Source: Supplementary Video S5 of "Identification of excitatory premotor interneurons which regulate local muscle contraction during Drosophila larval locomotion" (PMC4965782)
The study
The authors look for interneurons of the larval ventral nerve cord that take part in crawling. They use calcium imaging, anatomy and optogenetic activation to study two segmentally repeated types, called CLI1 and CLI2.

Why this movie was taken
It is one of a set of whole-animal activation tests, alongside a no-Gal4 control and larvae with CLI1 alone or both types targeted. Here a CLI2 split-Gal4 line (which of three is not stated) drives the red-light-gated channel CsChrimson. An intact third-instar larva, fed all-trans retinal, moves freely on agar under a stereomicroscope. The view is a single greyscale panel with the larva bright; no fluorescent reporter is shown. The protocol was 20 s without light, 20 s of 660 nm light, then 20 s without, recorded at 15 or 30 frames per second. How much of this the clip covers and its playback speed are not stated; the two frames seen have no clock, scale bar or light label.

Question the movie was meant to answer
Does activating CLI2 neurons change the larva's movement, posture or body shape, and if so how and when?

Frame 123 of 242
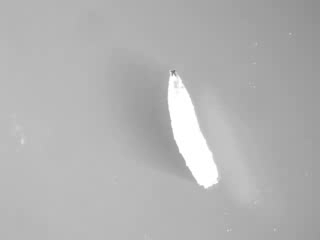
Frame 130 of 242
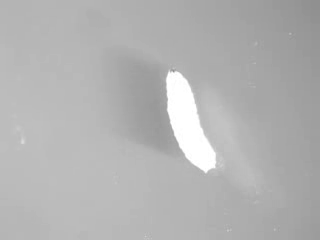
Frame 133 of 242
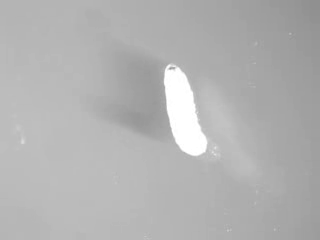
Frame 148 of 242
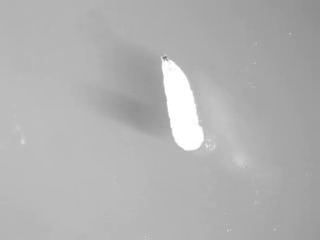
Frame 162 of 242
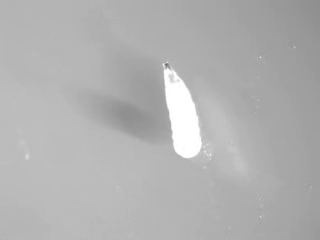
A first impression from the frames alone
Widespread shortening splits into a brief front contraction and a lasting rear contraction. Seen: by 129-130 the front is already broad and blunt while the tail keeps its tapered, notched outline. By 133 the tail is a smooth dome. From 136 the front narrows and extends again, but the rear does not re-lengthen. Inference: anterior segments respond transiently and posterior segments tonically, although CLI2 neurons repeat along the cord. A front-to-rear difference in CLI2 drive, in line expression or in escape from tone by a head circuit could cause this. Fluid pushed forward from the rear could also blunt the front without active contraction there.

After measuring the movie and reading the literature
Front pulse may be an ordinary crawling stride
When light switches on the CLI2 neurons in this one larva, the rear shortens, domes and stays that way, while the brief blunting of the front has the size of an ordinary crawling pulse and comes only slightly early, so it need not be a response to the light.

What cannot be shown comes first. There is one CLI2 larva and one light onset, so nothing here can prove whether the front's brief pulse follows the light or the stride. Segments cannot be tracked in the saturated image.

The first reader's observation is real. After light onset at frame 123 head width rises from 14 to 20 pixels at frame 131 and returns to 11-12 by 136-138. Tail width reaches 23 at 131 and stays at 24-27; body length falls from 119 to 94 and stays below its dark range of 123-142. The pulse survives three of three thresholds, and the dish is still.

The reader was not shown the dark half. There the larva's silhouette is recoverable and it is crawling. In three of three measured dark strides the front widens, blunts and then extends (peaks 32, 68, 103). The lit pulse has the same size: 18.2 pixels against 16.6-18.4 at the head, 25.8 against 25.4-25.5 further back. An ordinary pulse can therefore look like this without light. Its timing is less comfortable for that account: it came 28 frames after the last pulse instead of 35-36, and it rose over 10 frames instead of 5-7. Light, or fluid pushed from behind, may have hastened or shaped it. I give the wave in flight about 60%, a light-evoked front contraction 22% and passive pushing 13%.

What light clearly accompanies is behind. Around the front peak the tail moves 1-2 pixels in three of three dark strides, but 30 here. The tail domes and a shadow darkens beside it from frame 131, consistent with a lifted tail. Part of the rear's apparent shortening may be foreshortening.

Two other activation movies, CLIs and CLI1, show no blunt-then-extend front (0 of 2, by eye). All three other larvae show ordinary front pulses in the dark.

The paper reports abdominal contraction and CLI2-specific tail lifting, and Figure 6a pictures the domed rear with a narrow head. Figure 7 plots, for focal CLIs activation, some segments shortening while A1 lengthens. Its CLI2 lines label abdominal cells, which would explain a spared front, though this is inference. The front pulse was not found in the passages read.

A loose end: five front pulses under light, 20-27 frames apart, while the larva creeps forward. Such intervals are normal in the other larvae, and one larva cannot establish a persisting front rhythm.

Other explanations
1. Light evoked or triggered the front contraction (first reader's inference), about 22%. For: pulse peaks 8 frames after light, early and slower-rising than 3 of 3 dark strides. Against: amplitude is that of a dark stride; CLI2 lines are abdominal; 0 of 2 other activation movies show it.
2. Rear contraction pushed fluid forward and widened the front, about 13% as main cause. For: early, slow rise begins as the tail advances (126 on), and extra head advance. Against: 30 px of extra tail advance gives no more front width than a dark stride.
3. Startle by the light without CsChrimson, about 4%. Against: no tail doming in the control movie (1 of 1); paper reports no effect in controls.
4. Mask or brightness artefact, about 1%. The step is 1-2 px; rise and fall occur in lit frames at 3 of 3 thresholds.
Separately, the lasting rear change may be largely tail lift; its share is untested.

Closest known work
Nearest: PMC4965782 (source; passages and Figs 3, 6, 7, S1 opened). Same: lasting abdominal contraction, CLI2 tail lift, narrow head in Fig. 6a. Left as new: only the description of a brief front pulse, with one event and an ordinary explanation.
PMC9199175 (passages opened): posterior-to-anterior contraction and the piston coupling of head and tail. Same: normal stride. Differs: no CLI2 activation.
PMC3616270 (passages opened): head and thorax move differently and between abdominal waves. Differs: no activation.
PMC3156121 (opened, abstract and introduction): anterior segments have a separate head-sweep programme. Differs: spontaneous.
PMC6994239 (passages opened): A18b3 active forward and A18a both ways, citing the source; matching them to CLI1 and CLI2 is my inference. A18a is premotor to dorsal longitudinal motor neurons. No such behaviour in the passages read.
PMC4829418 (passages opened): GDL activation relaxes muscles and immobilises larvae, an opposite effect.
PMC6572865 (passages opened): feedback neurons for transverse muscles; different effect.
PMC4637366 (search result only): fictive abdominal and thoracic patterns.

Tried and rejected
My first reading leaned on anterior widening starting before the light; a check showed this is too small to count, so I dropped it. Segment tracking: not possible (saturated, about 120 px long). Dark head outline at 85-97 was clipped by the first mask and repaired. Dish motion in the dark could not be tracked, so dark stride length on agar is unknown. Straight-axis widths in CLIs and CLI1 movies fail once the larvae bend (judged by eye); one pass crashed. Masks in the lit half of the control are weak. Clip timing: 20 s over 122 dark frames would be about 6 frames/s, but Fig. 6a panels resemble frames nearer 15 frames/s; unproven, so times are in frames.

